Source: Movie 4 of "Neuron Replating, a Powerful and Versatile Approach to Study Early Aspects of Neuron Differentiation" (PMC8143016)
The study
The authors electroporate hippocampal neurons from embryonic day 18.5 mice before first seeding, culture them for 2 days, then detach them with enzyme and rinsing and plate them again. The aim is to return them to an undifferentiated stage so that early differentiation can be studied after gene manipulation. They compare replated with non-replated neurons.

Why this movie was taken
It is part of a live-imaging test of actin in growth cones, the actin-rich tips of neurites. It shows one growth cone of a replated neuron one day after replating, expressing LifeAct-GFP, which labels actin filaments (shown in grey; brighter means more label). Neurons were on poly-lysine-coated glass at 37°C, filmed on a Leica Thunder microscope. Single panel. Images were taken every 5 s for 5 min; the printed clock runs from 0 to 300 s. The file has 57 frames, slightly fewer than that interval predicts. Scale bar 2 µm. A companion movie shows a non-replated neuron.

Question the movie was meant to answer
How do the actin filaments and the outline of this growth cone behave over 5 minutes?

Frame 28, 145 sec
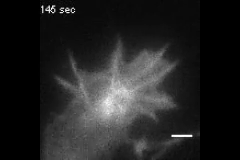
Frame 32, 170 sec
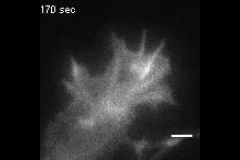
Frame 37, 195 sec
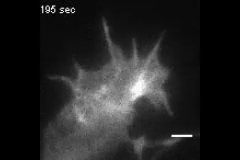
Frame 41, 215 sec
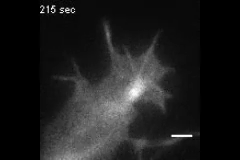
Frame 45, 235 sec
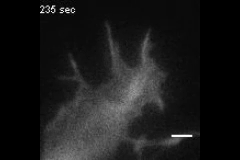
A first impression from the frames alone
A veil-born actin focus moves inward nearly 3 µm, condenses to saturation, stalls and disperses while its filopodium lengthens. Seen: the focus appears by 150 s where a veil lobe breaks into points. It becomes a streak, then shifts inward and compacts until it saturates near 190-205 s. It stops beside the concave margin and fades by 235 s, while the filopodium tip advances rather than being dragged back. Known: retrograde flow carries peripheral actin inward. Inference: simple flow would carry material without concentrating it, so brightening during travel implies convergence, contraction or continued local assembly. Opposite movement of focus and tip along one rib implies either fast tip assembly or slippage between the veil network and the bundle. A folding dorsal ruffle rolling inward is the main alternative.

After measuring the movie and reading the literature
Bright actin patch rides inward in growth cone
In one nerve-cell growth cone, a bright clump of actin forms near the front, moves about 3 micrometres inward while brightening, stops and fades; the source paper already plots this same streak as its example of ordinary inward actin flow.

What cannot be settled comes first: this is one event in one growth cone, with no actin speckles, membrane marker or depth, so its cause is untested.

The peripheral growth cone is a treadmill: actin assembles at the edge, drifts inward and is taken apart. Is this bright patch more than that?

The patch is real. It appears by 150 s where a front lobe breaks into points, moves 3.0 µm inward by 200 s at 3.7 to 4.2 µm/min, then holds its place to 215 s. Its signal above the surroundings rises at least 1.9-fold by 190-195 s, beginning before the display clips, and falls by 235 s.

Several measurements go against the first reading. The patch does not condense on the way: its half-maximum area grows from 1.8 to 2.7 µm2 and narrows only after it stops. Its surroundings brighten too, so contrast stays near 2 during travel, and along some nearby lines it does not brighten steadily. Its fading belongs to a wider dimming in which the distal cone loses 57% of its label and a third of its area. The filopodium on its rib advances only about 1 µm by 195 s, and another one rooted nearby shortens.

The source paper already plots it. Figure 4E prints this movie's first frame with a kymograph line and marks the streak as retrograde flow. Laying that line on the movie reproduces the streak, best with a 3-pixel shift, judged by eye. The speed is within the paper's spread for replated cones but about half its mean. Inward movement is the rule in this cone: 11 of 39 automatically linked ridges move in by 1 µm or more, two of them parts of this patch, and none moves out that far. Seven of the other nine also end brighter.

Is the gain unusual? In Aplysia, flow converges but tracked regions lose signal. Here merging veil, net assembly or added height could each explain it. Height is plausible because retracting lamellipodia lift and ruffle. A tip that extends while the network flows inward needs only tip assembly faster than flow; slippage need not be invoked.

None of the three other movies shows a full match, but they are weak tests: one is saturated centrally and two are dominated by recovery from bleaching.

Verdict: an ordinary flow event already shown in the source paper, with a gain in brightness whose cause this movie cannot decide.

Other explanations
1) Veil folding or lifting (ruffle) that rolls inward: about 45% as a contributor, about 20% as the whole story (overlaps with the best explanation). For: starts at a crumpling veil lobe; ring brightens too; widefield adds up height; DRG lamellipodia lift and ruffle on retraction. Against: no clear curved free edge; focus lies along a straight rib. Not testable without a membrane marker. 2) Travelling zone of local assembly: about 10%. For: footprint and excess grow; in Aplysia tracked regions instead lose signal, to about 40% in 5 min. Against: other ridges also move inward; needs speckles. 3) Myosin II contraction: possible contributor, untested; in Aplysia blebbistatin did not change peripheral convergence or turnover. 4) Artefact (drift, splice, gain): under 5% for the track; neighbouring process and scale bar stay put. A focus or height change remains possible for the late dimming. 5) Display clipping alone: excluded for the early brightening, which precedes it; it limits size and shape at 190-210 s.

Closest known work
PMC8143016 (opened), nearest: the same streak, plotted and called retrograde flow; differs only in not discussing the gain in brightness, stall or tip. PMC3281045 (opened): Aplysia growth cones, 5 s interval; flow converges, tracked control regions shrink about 60% in 3 min while integrated intensity falls to about 40% in 5 min; central build-up and edge retraction when turnover is blocked. Same: inward flow, convergence. Differs: here excess rises without drug, but no filament region is tracked. PMC3705140 (opened): LifeAct, NG108-15 collapse; actin concentrates centrally while some filopodia persist; no single travelling focus. PMC4713067 (opened): DRG lamellipodia lift and ruffle on retraction. PMC5741660 (abstract only): actin waves travelling outward along neurites. Left as new: only the gain in excess signal during travel (at least 1.9x, one event), cause unknown.

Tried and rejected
Single-line kymograph with fixed tip threshold gave a flat tip (7.5-8.5 µm) because the filopodium swings off the line and halo intrudes; replaced by thresholded tip search. A ridge-walk tip tracker jumped to the middle filopodium in frames 29, 30, 32, 33; discarded. Optical flow cannot separate transport from brightening. Fixed-radius disc totals are no mass balance, as the disc takes in more cell as it moves in. Automatic ridge linking split this focus in two (frames 18-34 and 34-46) and includes filopodial shafts, so its counts are rough. Some automatic slopes on shifted lines (1.3-2.6 µm/min) were spoilt by jumps to other bright spots and not used as speeds. Radial kymographs of Movie 3 failed as a control because the centre is saturated. Searches for growth-cone ruffles, intrapodia and filopodial tip assembly found no closer open paper.

